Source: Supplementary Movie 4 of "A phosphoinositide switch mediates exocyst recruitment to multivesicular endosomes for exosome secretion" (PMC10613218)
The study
The authors use cultured mammalian cells to study how multivesicular endosomes (MVEs), whose internal vesicles can be released as exosomes, are trafficked. They test the exocyst, an eight-subunit complex known for tethering secretory vesicles to the plasma membrane, and membrane phosphoinositides.

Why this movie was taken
It follows fixed-cell staining and confocal imaging of exocyst subunits and MVEs, and looks specifically close to the plasma membrane. Live cells with endogenous Exo70 (an exocyst subunit) tagged with sfGFP also express RFP-CD63, an MVE marker. The line is probably NMuMG (mouse mammary epithelium), the only sfGFP-Exo70 line listed. No drug or knockdown is mentioned. Time-lapse TIRF microscopy shows mainly fluorescence near the plasma membrane at the coverslip. Single small merged field; green is presumably sfGFP-Exo70 and magenta RFP-CD63 (colours not stated). 20 frames; the printed clock runs 00:00 to 01:35, read as min:s, about 5 s per frame, matching one of the stated TIRF rates. Scale bar 1 µm.

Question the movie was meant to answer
How do the Exo70 and CD63 signals behave over time, and relative to each other, near the plasma membrane?

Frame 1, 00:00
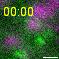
This small patch of basal cell cortex, about 4 µm across, is where multivesicular endosomes must dock if they are to release exosomes. An MVE carries CD63 on its limiting membrane and internal vesicles, so RFP-CD63 marks the organelle as it comes within roughly a hundred or two hundred nanometres of the plasma membrane, though CD63 also labels lysosomes and can sit in the plasma membrane itself. Exo70 is the exocyst subunit that, in other work, binds PI(4,5)P2 at the plasma membrane, helping the complex tether secretory vesicles before SNARE-driven fusion. Whether exocyst serves MVEs the same way is what the movie probes: does Exo70 join a CD63 compartment, and does it stay until that compartment disappears?

At the start, several CD63 compartments already lie near the membrane: a large, bright, possibly clustered one and at least two dimmer ones, each blurred to about a micron or less. Exo70 is concentrated in two patches over a diffuse pool, probably cytosolic and loosely membrane-bound protein. These brightest patches lie beside the CD63 compartments rather than on them; only the central compartment has a pale fringe hinting at weak overlap. So most MVEs here are near the membrane without obvious Exo70 enrichment, and one frame cannot tell docked from passing.

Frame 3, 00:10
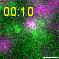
Exo70 now overlaps the central MVE, the first candidate for exocyst joining a CD63 compartment here. At 00:05 this MVE was still mostly CD63 alone while the Exo70 patch below it brightened; by 00:10 that patch has broken up into dimmer, spread-out signal reaching the MVE's edge, where both markers are strong. The patch's centre was about 1.3 µm from the MVE at 00:05, so its Exo70 would have had to spread or travel roughly a micron to reach it; Exo70 recruited separately from the cytosolic pool is at least as likely, and 5 s sampling cannot distinguish these. CD63 also brightened, so the MVE may have come closer to the membrane, and one frame of overlap could still be chance.

Elsewhere Exo70 turns over within seconds: the lower patch faded by 00:05 and a new one appeared left of the central MVE. The left MVE shifted about half a micron away without obvious Exo70, so it is probably not firmly tethered, whereas the large CD63 cluster and central MVE barely moved. No CD63 compartment has clearly vanished, so there is no sign of fusion.

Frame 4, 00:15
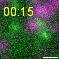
The central MVE has lost most of its Exo70 overlap, so the association seen at 00:10 did not last as stable tethering. The compartment remains little more than 0.1 µm from its earlier position, with CD63 back at about its 00:05 level, while Exo70 now lies mainly beside it in an elongated patch, brightest at the end farther from the MVE. Exo70 may have dissociated and regrouped nearby, or separate Exo70-bearing membranes may have passed the MVE; 5 s sampling cannot tell which.

Because TIRF excitation falls steeply with depth, the rise and fall of CD63 within 10 s could mean that the MVE dipped toward the membrane and moved back, which would also dim any Exo70 still on it. Nothing here shows fusion, although a compact CD63 spot does not exclude it by itself: in HeLa cells, exosomal CD63 can stay visible at a fusion site for well over a minute (PMC5839777). The left MVE has dimmed too, whereas the large CD63 cluster stays near the membrane. The left Exo70 patch persists with only a small shift, so not every patch turns over within 5 s.

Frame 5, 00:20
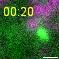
Exo70 has gathered into a single strong, compact patch beside the central MVE rather than on it. In 5 s the arm of the elongated Exo70 patch alongside the MVE dimmed, and its far end became the brightest Exo70 signal so far, centred just under a micron from the MVE with their edges nearly touching. The patch shows little CD63. Exo70 from the arm may have moved into it, more may have been recruited from the cytosol, or a CD63-poor carrier bearing exocyst, perhaps a recycling vesicle, may have approached the membrane. In NMuMG cells, exocyst arrives with Rab11 recycling vesicles and stays roughly 10-14 s before fusion (PMC6277416).

The central MVE persists, shifted only slightly, so it remains near the membrane without strong Exo70. The left Exo70 patch has dispersed, so it too was short-lived. The left MVE is no longer visible; having dimmed beforehand at the field's edge, it probably moved deeper or sideways, and no CD63 burst points to fusion.

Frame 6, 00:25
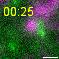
The Exo70 patch beside the central MVE has lost much of its signal within 5 s, so this strong accumulation was also brief. What remains is smaller and dimmer, with a faint arm running back up alongside the MVE. Exocyst probably came off the membrane, or its carrier moved deeper or fused. In other work, exocyst leaves secretory vesicles around the time they fuse, but without a cargo marker for this patch, fusion here is only a guess.

The central MVE did the opposite: it brightened in CD63 while shifting only about a tenth of a micron, so it probably moved closer to the plasma membrane. Because the two markers changed in opposite directions, a simple focus drift is unlikely. The MVE and Exo70 remain side by side, with at most a pale overlap where their edges meet, so the MVE's approach does not coincide with clear Exo70 enrichment on it. A weak Exo70 patch has also formed at the lower left, away from any evident CD63 compartment.

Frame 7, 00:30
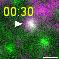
Exo70 is now strongly concentrated on the central MVE, in the clearest association so far and the one the authors mark with an arrowhead. The MVE has barely moved, but its core now carries intense signal from both markers, with Exo70 offset toward the side where the faint arm had been. That arm is gone, so its Exo70 may have shifted about half a micron onto the MVE, or the exocyst may have been recruited from the cytosol. CD63 brightened at 00:25, before Exo70 joined, which fits an MVE nearing the membrane first and engaging exocyst there, perhaps through PI(4,5)P2, though one such sequence proves little.

CD63 also forms a wider, dim halo around the core. This could be a closely apposed second compartment or CD63 beginning to spread into the plasma membrane, but the bright core persists, so fusion is not shown.

Away from the MVE, Exo70 patches without evident CD63 persist: the lower-left one has strengthened, and another lies about 0.6 µm beyond the former neighbouring patch, either moved or newly formed.

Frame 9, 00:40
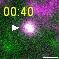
Exo70 has now stayed with the central MVE across three successive time points, which makes chance overlap less likely and contrasts with the brief contact at 00:10. At 00:35 Exo70 was strongest on the side of the MVE facing away from the large CD63 cluster. By 00:40 both markers fill a compact core rimmed by CD63, the brightest this compartment has been. Since 00:30 both signals have shifted by about 0.3 µm in the same direction, as expected if exocyst is bound to the MVE; it could also hold the MVE at the membrane while allowing some movement, but shared movement alone does not show tethering.

The CD63 surge nearly doubled the compartment's bright area within 5 s, while Exo70 did not rise with it. A move closer to the plasma membrane should brighten both markers unless Exo70 already sat on the side facing the membrane, so merging with, or overlap by, another CD63 compartment is also a serious possibility. The wider halo at 00:30 faded before the core brightened, which argues against CD63 having begun to spread into the plasma membrane then. Fusion is still not shown.

The separate Exo70 patches had dispersed by 00:35, and only dim ones are present now, so Exo70 persists here selectively.

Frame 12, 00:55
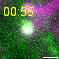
Exo70 has stayed on the central MVE for six successive time points, about 25 s, so this looks like sustained exocyst engagement rather than a passing contact. Between 00:40 and 00:50 the area of bright Exo70 on the compartment more than doubled while CD63 stayed about level, so more exocyst was probably recruited, or an Exo70-bearing carrier joined. An Exo70 extension reaching about half a micron from the MVE has been present since 00:45. The MVE has moved only 0.1 to 0.2 µm.

At 00:55 Exo70 dominates most of the compartment, with CD63 strongest toward the side facing away from the large cluster. This last shift comes mainly from CD63, which dimmed and narrowed over the last 5 s, while Exo70 stayed intense without growing further. Moving slightly deeper should dim both markers, but Exo70 is saturated in the core, so a small loss there would be hidden; alternatively, some CD63 membrane left. A dim CD63 patch now lies between the MVE and the cluster, either separated from one of them or newly arrived. CD63 shows no spreading burst, so fusion is not shown. Separate Exo70 patches reappeared at 00:55, so exocyst also assembles away from MVEs.

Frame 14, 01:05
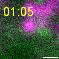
The exocyst has left the central MVE abruptly, while CD63 stays at the membrane. Exo70 covered most of the compartment at 00:55, yet by 01:00 only a pale trace remained on one side, and by 01:05 the MVE is almost purely CD63. The Exo70 extension vanished too. A move deeper would have dimmed both markers, but CD63, which had dipped at 00:55, rebounded at 01:00 to its widest bright area so far before shrinking again by 01:05. Exo70 therefore probably dissociated, or an Exo70-bearing carrier left or fused.

In NMuMG cells, Exo70 leaves recycling vesicles about 1.4 s after they fuse (PMC6277416). If MVEs behave the same way, this loss could follow a fusion between 00:55 and 01:00; otherwise it could be a failed tethering attempt or a hand-over to SNAREs before fusion. The compact CD63 that remains does not settle this. Exosomal CD63 can stay at a fusion site for well over a minute (PMC5839777), and RFP-CD63 was not chosen to report the loss of acidity at fusion. No spreading burst is seen, so fusion is not shown, but it is not excluded.

The CD63 spot then shifted about 0.3 µm by 01:05, which fits a still mobile organelle somewhat better than immobile released material. Exo70 now forms a patch about 1 µm away, but whether it came from the MVE is unclear.

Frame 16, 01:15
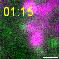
The central MVE stays at the membrane without exocyst for another 10 s, and a second, brighter CD63 compartment comes up beside it. At 01:10, under an arrowhead that the authors also placed here earlier, the MVE is dimmer but still compact, almost pure CD63 and moved by less than 0.2 µm. At 01:15 the same site holds nearly as much CD63, now as the end of a ridge leading to an elongated, brighter CD63 compartment centred about 1 µm away, where there was almost none 5 s before.

The newcomer could be the dim CD63 compartment that entered from below at 01:10 and is gone from there by 01:15; that would need about 1.2 µm of travel in 5 s, a speed motors easily reach. It may instead have risen from deeper in the cell, or part of the central MVE may have been drawn out toward it. Sampling at 5 s cannot settle this. The large cluster has also brightened and CD63 haze nearby has increased, but with other compartments this close, that is not a clear fusion burst.

Exo70 remains separate from the bright CD63: the patch seen at 01:05 has dispersed, another compact patch lies farther off, and weaker spots lie beside the central MVE and just beyond the newcomer. The MVE has therefore kept its CD63 at this site for about 15 s since losing most of its Exo70.

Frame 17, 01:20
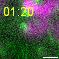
The central MVE and its bright neighbour both lose CD63 from the near-membrane zone within the same 5 s. The neighbour's site is nearly empty, and the central site, which kept its CD63 through 01:15, now holds only a broad, dim remnant. The large cluster remains bright, so a general loss of focus is unlikely. The central MVE's CD63 thus falls some 20 s after most of its Exo70 left, and the neighbour never showed clear Exo70 enrichment.

The shared timing suggests that the two were linked or were moved together, either deeper or sideways, perhaps into the cluster. Fusion also remains possible: CD63 released into the plasma membrane could spread too thinly to see within 5 s. The haze between the central site and the cluster gives little support for this, because it was already present at 01:15 and has weakened rather than grown.

Exo70 has meanwhile strengthened in place into a compact patch about half a micron from the central remnant, with only a pale overlap at their facing edges. The exocyst is probably assembling there, or arriving on a CD63-poor carrier. Further Exo70 signal has appeared along the edge of the large cluster, while the distant patch has largely dispersed, again within seconds.

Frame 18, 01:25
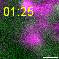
A CD63 compartment has come into the near-membrane zone without exocyst, so an MVE can reach this part of the cortex before, or without, visible Exo70 enrichment. At 01:20 this site held almost no CD63; 5 s later it holds a broad, soft-edged compartment about 1 µm across, roughly 0.9 µm from the dim remnant at the old central site. It lies within about 0.2 µm of where the bright neighbour sat at 01:15, so the simplest reading is that the same compartment sank out of the TIRF field and rose again, and that its loss at 01:20 was movement rather than fusion. Its identity cannot be followed across the gap, however, and a new MVE from deeper in the cell or the rising of the remnant's membrane remain possible. In islet cells, most CD63 compartments seen by TIRF are brief visitors that do not undergo exocytosis (PMC11605659). The blurred outline could mean it is still somewhat deep or moving, and a single frame of diffuse signal cannot show fusion.

The compact Exo70 patch beside the remnant has meanwhile gone, without any clear transfer to the new compartment, so this too was a brief assembly. The large CD63 cluster stays near the membrane.

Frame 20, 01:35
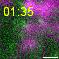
The new CD63 compartment is withdrawing from the near-membrane zone without having gathered visible Exo70. By 01:30 it is narrower but still bright at its core; by 01:35 it is much dimmer and has moved a little under half a micron in all, away from the large cluster. Gradual dimming with drift, and no expanding CD63 ring, suggests that it is sinking or being carried off rather than fusing, although slow or partial release cannot be excluded. The large cluster stays bright, so focus loss alone is unlikely. Hazy CD63 persists between the two, including the weak remnant at the old central site.

A dim Exo70 patch is back at 01:35, about 1.5 µm from the fading MVE and about 0.1 µm from where the compact patch lay at 01:20. The exocyst is again assembling beside CD63 membrane rather than on it, perhaps at a preferred spot on the plasma membrane, though two appearances could be chance.

Over the whole movie, one MVE held Exo70 for about 25 s, lost most of it by 01:00, and kept its CD63 at the membrane for about 15 s more before that fell too. That supports transient exocyst engagement near the plasma membrane, but does not demonstrate tethering or exosome release.

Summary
Multivesicular endosomes must reach the plasma membrane and fuse with it to release exosomes. In other work, exocyst tethers vesicles there, partly through Exo70 binding PI(4,5)P2. In this patch of cortex, CD63 compartments came and went while Exo70 repeatedly formed patches that mostly lasted seconds. The central MVE, already near the membrane at 00:00, overlapped Exo70 briefly at 00:10, then sat beside a strong, CD63-poor Exo70 patch at 00:20. It brightened in CD63 at 00:25, probably by moving closer to the membrane, and carried concentrated Exo70 from 00:30 to 00:55. CD63 surged at 00:40, before Exo70 on the compartment more than doubled in area by 00:50; at 00:55 CD63 dipped. By 01:00 Exo70 was nearly gone and CD63 had rebounded. The MVE kept its CD63 at this site through 01:15, when a brighter CD63 compartment appeared about 1 µm away. Both had dimmed sharply by 01:20. A compartment reappeared at the neighbour's position at 01:25 and was fading by 01:35, without clear Exo70 enrichment. The large CD63 cluster persisted and grew brighter. No clear fusion burst was seen.

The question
The movie answers the question partly. Near the membrane, Exo70 and CD63 behave mostly independently, but one MVE held Exo70 for about 25 s (00:30–00:55). Both signals shifted in the same direction by about 0.3 µm by 00:40, which favours real association over chance overlap. Exo70 was nearly gone by 01:00, about 15 s before the MVE's CD63 began to fall (01:15–01:20). This supports transient exocyst engagement with an MVE. It does not show that exocyst tethers MVEs or promotes exosome release: this is one event in one field, sampled every 5 s, without perturbation or a fusion reporter. In the paper's confocal movie, Exo70 rides on travelling CD63 vesicles for tens of seconds, so holding Exo70 that long does not by itself mean tethering at the plasma membrane. Nor does a lasting CD63 spot rule out fusion, because exosomal CD63 can stay at a fusion site for well over a minute (PMC5839777).

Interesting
1. CD63 brightened at 00:25, before Exo70 joined at 00:30, although at 00:10 the two had risen together. MVEs may approach the membrane first and recruit exocyst there. Confidence is low, from one event. Faster TIRF of many MVEs, with a PI(4,5)P2 sensor and acute PI(4,5)P2 depletion, would test the order and its cause.

2. Exo70 left by 01:00 while CD63 remained until 01:15. In NMuMG cells, Exo70 leaves recycling vesicles about 1.4 s after fusion (PMC6277416), so the MVE may have fused between 00:55 and 01:00 and left CD63-bearing exosomes in place; alternatively, tethering failed or exocyst handed over to SNAREs before fusion. The order is clear here, but its meaning is uncertain. CD63-pHluorin imaged with Exo70 in a third channel, with and without SNARE depletion, would show whether fusion precedes or follows exocyst loss.

3. Exo70 formed CD63-poor patches beside the MVE (00:20), and one such patch weakened shortly before Exo70 appeared on the MVE. Recycling carriers might deliver exocyst, or the sites may be unrelated. The patches are clear; transfer is a guess. Co-imaging Rab11 and another exocyst subunit, or photoconverting tagged Exo70 in a patch, would test this.

